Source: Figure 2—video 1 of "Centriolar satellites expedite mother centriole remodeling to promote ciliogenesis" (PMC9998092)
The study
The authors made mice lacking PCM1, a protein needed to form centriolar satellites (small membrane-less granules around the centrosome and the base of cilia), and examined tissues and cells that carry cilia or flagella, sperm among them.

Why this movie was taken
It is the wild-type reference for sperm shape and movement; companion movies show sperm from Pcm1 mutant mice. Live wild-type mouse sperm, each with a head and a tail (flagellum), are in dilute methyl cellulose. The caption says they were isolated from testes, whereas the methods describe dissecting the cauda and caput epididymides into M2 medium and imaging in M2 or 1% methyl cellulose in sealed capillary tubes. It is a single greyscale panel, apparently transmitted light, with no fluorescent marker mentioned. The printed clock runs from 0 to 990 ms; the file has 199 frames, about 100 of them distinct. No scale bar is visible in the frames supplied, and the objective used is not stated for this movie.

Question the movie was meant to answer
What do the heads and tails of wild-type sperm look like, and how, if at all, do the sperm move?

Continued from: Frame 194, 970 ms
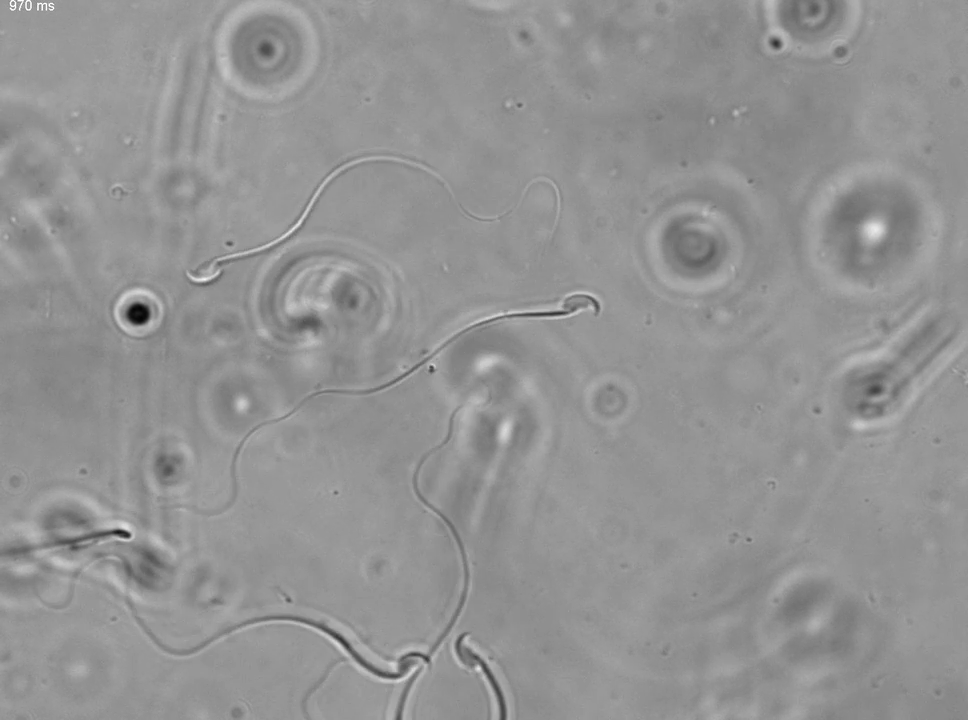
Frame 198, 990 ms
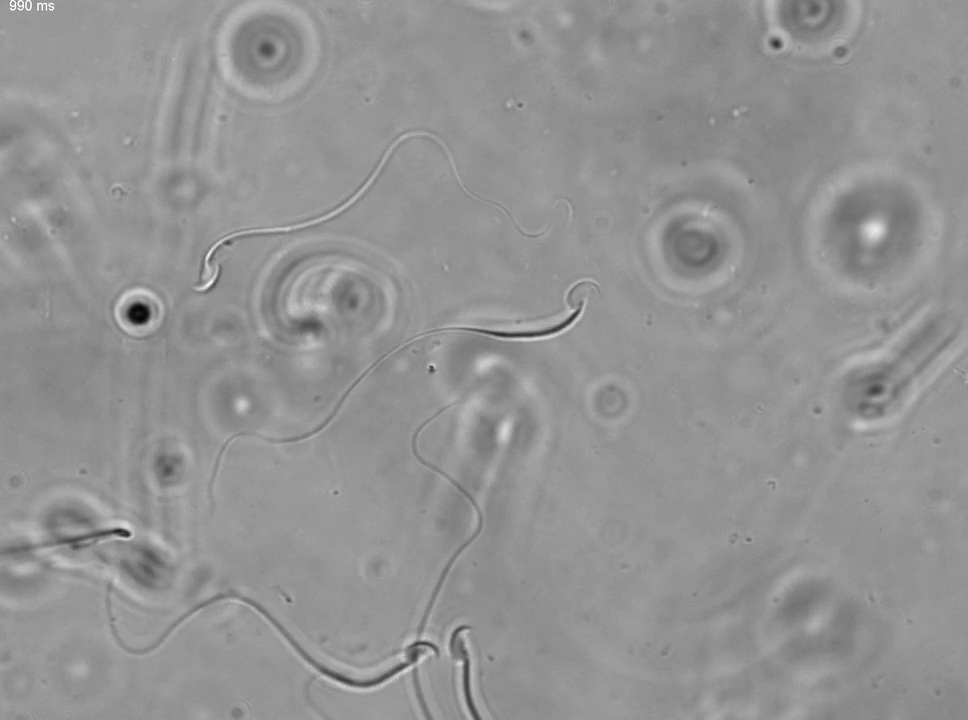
The sperm's axonemes are caught in mid-beat, when new neck bends form and the heads swing more than they advance. In the leading sperm the neck curls over 20 ms and the hook shifts sideways with almost no forward gain, while older bends move 60-90 pixels tailward. The poorly progressing sperm forms a neck bend too, so its dyneins still work and its progress must be judged over whole beats. The lower neighbour's wave crest moves back about 50 pixels, near the earlier wave-speed estimate.

The descender's flagellum also sends bends toward its tip. Below the crossing it runs separately from the neighbouring head's swinging neck, strengthening the view that they are two cells.

This wild-type sample thus shows hooked heads, long tapering flagella and repeated bends that drive swimming in several cells. Beat rate and progress vary, and some defocused cells barely move, so the mutant comparison needs many cells.

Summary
Mouse sperm swim by continually bending a tapering flagellum. Known from other work, ATP-driven dyneins slide the axoneme's doublets, and anchoring turns that sliding into bends. Here bends form behind the hooked head and travel tailward, most clearly at 210–260 and 380–430 ms, while the cell advances the other way. Near the head the strokes are lopsided: five tracked cells curl the neck strongly away from the hook and bend it little the other way.

By 130 ms several sperm were moving in different directions, ruling out shared drift. Each cell kept a steady beat, averaging about 57–75 ms, with separate tempos in the two entering neighbours. The descender covered about one sperm length by 790 ms. From 350 to 990 ms the two sperm entering from the left each advanced roughly four-fifths of a length.

The upward swimmer instead slowed at about 330–350 ms and turned steadily from head-up to head-down, while its beat stayed near 75 ms. Its tail first met the descender's near 390 ms, turned sharply with it at 660 ms and was clear by 790 ms without its progress recovering, so the crossing neither started nor sustained the slowing.

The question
The movie clearly gives a qualitative answer. In-focus, flat-lying heads are hooked and condensed (0, 580 and 990 ms), and each flagellum tapers from a thick proximal part to a fine tip. Most in-focus sperm swim head-first on repeated, travelling bends (0, 350, 580 and 790 ms), with the head swinging as the neck bends.

It answers only partly for numbers. Speeds near 150 µm/s assume a 120 µm sperm, several cells leave the field, and defocused cells cannot be scored reliably. It cannot show axonemal or acrosomal structure, nor, without the mutant movies, what PCM1 does. The uncertain tissue source also matters: motility is acquired in the epididymis, and mouse caput sperm are normally immotile while cauda sperm swim (PMC8549708), so this swimming favours cauda sperm.

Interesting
1. The upward swimmer loses progress without losing its beat. Its stride fell from at least 6 µm per beat to about 2–4 µm at roughly 335 ms, before its tail met the descender's and long before its head reached the nearby particle. Loose surface adhesion, drag or altered waveform could explain it; loosely tethered mouse sperm keep beating in other work (PMC4354980). I am confident of the slowing, not its cause. Test: depth-resolved tracking on non-adhesive surfaces.

2. The lower entering sperm beats faster than its neighbour (about 57 versus 73 ms), yet takes shorter strides, so both advance at nearly the same pace. Waveform or drag may offset beat rate. Confidence is moderate, from two cells. Test: trace many flagella, compute thrust, and vary viscosity and ATP supply.

3. None of the five tracked sperm visibly rolls, and their paths curve, by differing amounts, toward the side of the strong neck bend, the upward swimmer most. In other mouse sperm, non-rolling cells with lopsided beats circle in a direction set by which cheek faces the surface (PMC4354980). Methyl cellulose near a wall may flatten the beat, as in human sperm confined to surfaces in viscous medium (PMC4667638). Confidence is moderate for the link, low for the cause. Test: record the same preparation with and without methyl cellulose, near and far from walls.

